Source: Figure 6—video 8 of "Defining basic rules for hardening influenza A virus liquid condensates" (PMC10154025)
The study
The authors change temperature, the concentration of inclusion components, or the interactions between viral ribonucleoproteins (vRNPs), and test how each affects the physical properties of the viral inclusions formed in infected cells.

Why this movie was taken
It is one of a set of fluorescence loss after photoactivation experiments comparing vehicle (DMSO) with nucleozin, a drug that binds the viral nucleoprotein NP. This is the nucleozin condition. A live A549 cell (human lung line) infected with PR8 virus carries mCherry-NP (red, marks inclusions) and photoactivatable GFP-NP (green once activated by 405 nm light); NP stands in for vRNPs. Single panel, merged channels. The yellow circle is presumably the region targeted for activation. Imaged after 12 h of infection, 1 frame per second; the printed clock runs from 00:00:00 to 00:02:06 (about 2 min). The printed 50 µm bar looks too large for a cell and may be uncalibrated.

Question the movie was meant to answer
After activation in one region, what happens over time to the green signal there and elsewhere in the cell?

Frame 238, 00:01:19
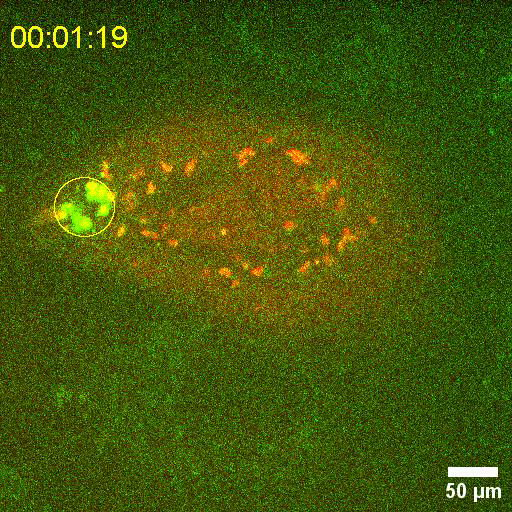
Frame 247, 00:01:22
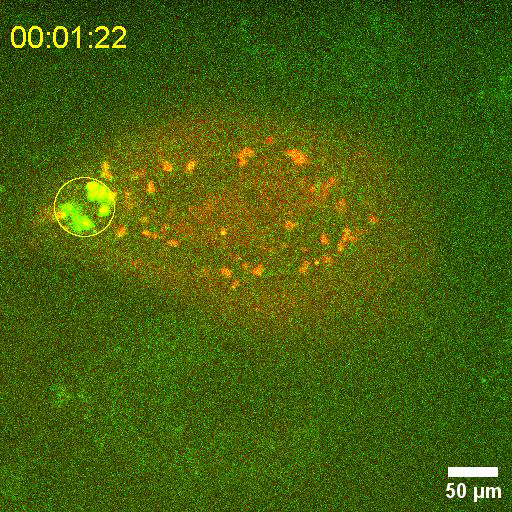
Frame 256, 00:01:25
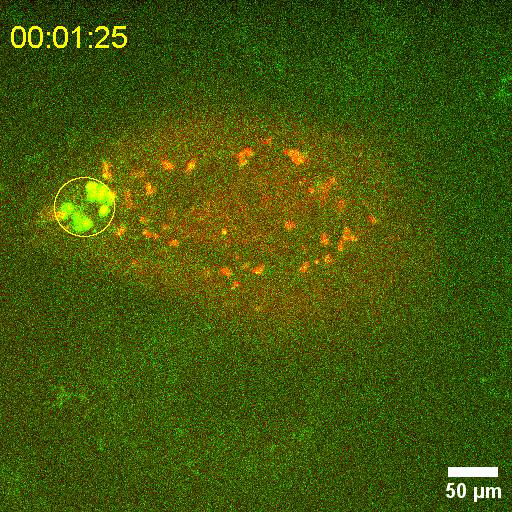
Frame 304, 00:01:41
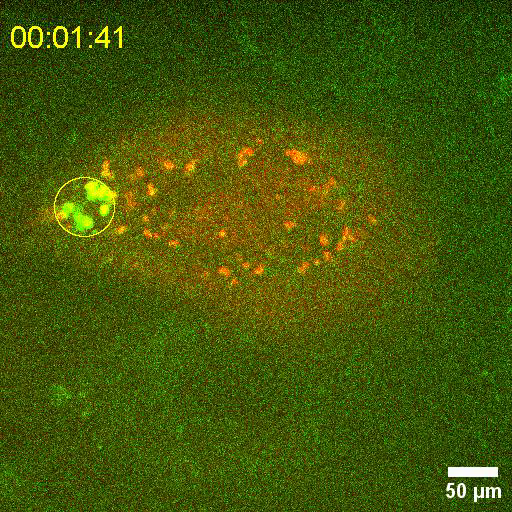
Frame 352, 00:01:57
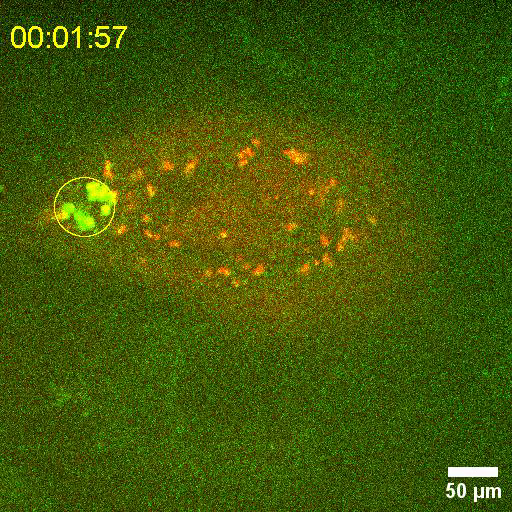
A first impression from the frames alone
A part-activated cluster keeps a sharp internal difference in tagged NP for two minutes. In the frames, the part of the cluster inside the target stays strongly activated, while a lobe protruding past the edge toward the nucleus keeps a clearly lower ratio of activated NP to mCherry-NP from about 1:04 to 2:06. In a liquid droplet of this size, internal mixing would normally erase such a difference within seconds. If this is one body, its NP barely moves inside, which is a more direct sign of hardening than retention in the whole region. The inference is weak because the lobe may be a separate inclusion touching the cluster, and the display is clipped.

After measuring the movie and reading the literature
Redder lobe lasts, but clipping hides its meaning
In one drug-treated cell, one lobe of an influenza inclusion cluster stays slightly less green than its neighbours for two minutes, but both colours are clipped, the lobe is a separate peak whose centre sat just inside the target's edge when the light was fired, and the paper already shows the lack of internal mixing with a cleaner test.

What could not be tested comes first: there is no z-stack to show one body, and no unclipped data to give a true ratio. Everything below concerns one lobe in one cell.

Part of the inclusion group at the cell's tip was lit by photoactivation. One lobe, on the nuclear side, looks yellower than the rest. The first reader took this as a half-activated body whose NP does not mix.

The difference is real on the display and lasts. After activation the lobe's green/red ratio is below one neighbouring peak in 101 of 122 distinct images and below another in 119 of 122; the gap does not flatten. That supports the first reader on persistence. It begins with activation, not at frame 195.

Three things weaken the reading. First, the lobe's peak was 2 px inside the target when the light was fired; the cluster drifted outward later, and only the outer flank was outside. Second, a red dip separates the lobe from its neighbour in 124 of 128 images, as expected of touching inclusions, although lumpy single bodies could also show dips. Third, green is at the ceiling in 94-100% of body pixels and about two thirds of lobe pixels, and much red is clipped. True levels of 320 and 700 would look the same. The displayed ratios differ little (0.91-0.98 against 0.84-0.88 at the two ends of the movie), and a second measure, the clipped fraction, hints at narrowing.

My best account, inferred, is a chain of hardened inclusions that touch without fusing, the end one having received less light. A sibling paper says nucleozin inclusions stick without coalescing. Persistence then needs only slow exchange between bodies, and the source paper measures slow loss: half-life 85 s against 14 s with DMSO. Exchange is probably not zero: 3 of 7 peaks just outside the target gained green above background and 4 changed little; haze is not excluded.

The general idea of stiff interiors is already in the source paper, by a cleaner test: Figure 6Q shows holes bleached inside 4 nucleozin inclusions that stay open and 4 DMSO ones that fill. The one nucleozin FRAP movie I measured agrees, with some fading of contrast. Figure 5 uses the same methods without nucleozin. Half-bleaching is an established test of mixing. This movie adds no cleaner evidence, and no independent repeat exists among the movies I opened. Unclipped raw data, z-stacks and deliberate half-activation of single large inclusions would settle it. I score it low.

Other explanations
1) One continuous body with arrested NP (about 20%). For: the gap does not flatten; slow loss; the paper's FRAP; Figure 6Q nucleozin inclusions are themselves irregular and lumpy, so dips do not exclude this. Against: two dips at nearly all times; no usable gradient. 
2) Display artefact as sole cause (about 10%; contributes to all readings): both channels reach 255, so colour depends partly on red brightness; lobe core red is 242-251, body B 230-242. Against: the lobe's green is clipped less often from the start, and the flank green is mostly unclipped (199 to 192). 
3) Blur at an object border plus the drawn ring: contributes to the flank value; ring pixels were excluded but few pixels remain. 
4) Drift bringing unactivated material alongside: the three red peaks keep their order and spacing while moving; unlikely. 
5) No exchange at all: not supported. Of 7 red peaks just outside the target, 3 gained green above local background by 24-40 s (35 to 69, 36 to 56, 31 to 59 grey levels against before activation) and 4 changed little. Two of the 3 adjoin each other, so at most 2 independent inclusions; haze and focus are not excluded.

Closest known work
Nearest: PMC10154025 (source, opened): same virus, drug and conclusion, from deliberate bleaching inside single inclusions (4 nucleozin examples in 6Q) rather than accidental edge activation. PMC10607852 (opened): nucleozin inclusions stick together but do not coalesce and lose internal rearrangement; no half-activation in passages read. PMC6456594 (opened): FRAP of untreated influenza inclusions, half time 2.9 s, highly variable; no nucleozin half-activation in passages read. PMC9758202 (opened): half-FRAP as the calibrated test of internal mixing, in other condensates. PMC10531356 (search abstract only): RSV pseudo-inclusions and cyclopamine. Left as new: only the anecdote of one edge lobe in one cell.

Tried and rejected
Tobit recovery of clipped green: unusable (body B diverged to 447). Smoothed ratio maps: dominated by clipped green over varying red. Trend of the gap: object-frame ratio says slight widening, tracked clipped fraction says narrowing; no trend is claimed. DMSO comparison: clipping in the ROI is 19% at activation and 1% by 30 s against 62% and 34% for nucleozin, so the displays are not comparable and no DMSO edge cluster was followed. FRAP video 10: summed pseudo-colour, not linear intensity; bleached centre 243 after bleaching, 240 late and 222 at the end, ring about 330 to 286 and then 266, so the relative contrast shrinks somewhat as the rest fades. My first report's claim of exchange from one neighbour was widened to a count of 3 of 7 peaks. The first report's remark that the trend was simply undecided is corrected: the direct ratio test favours persistence.

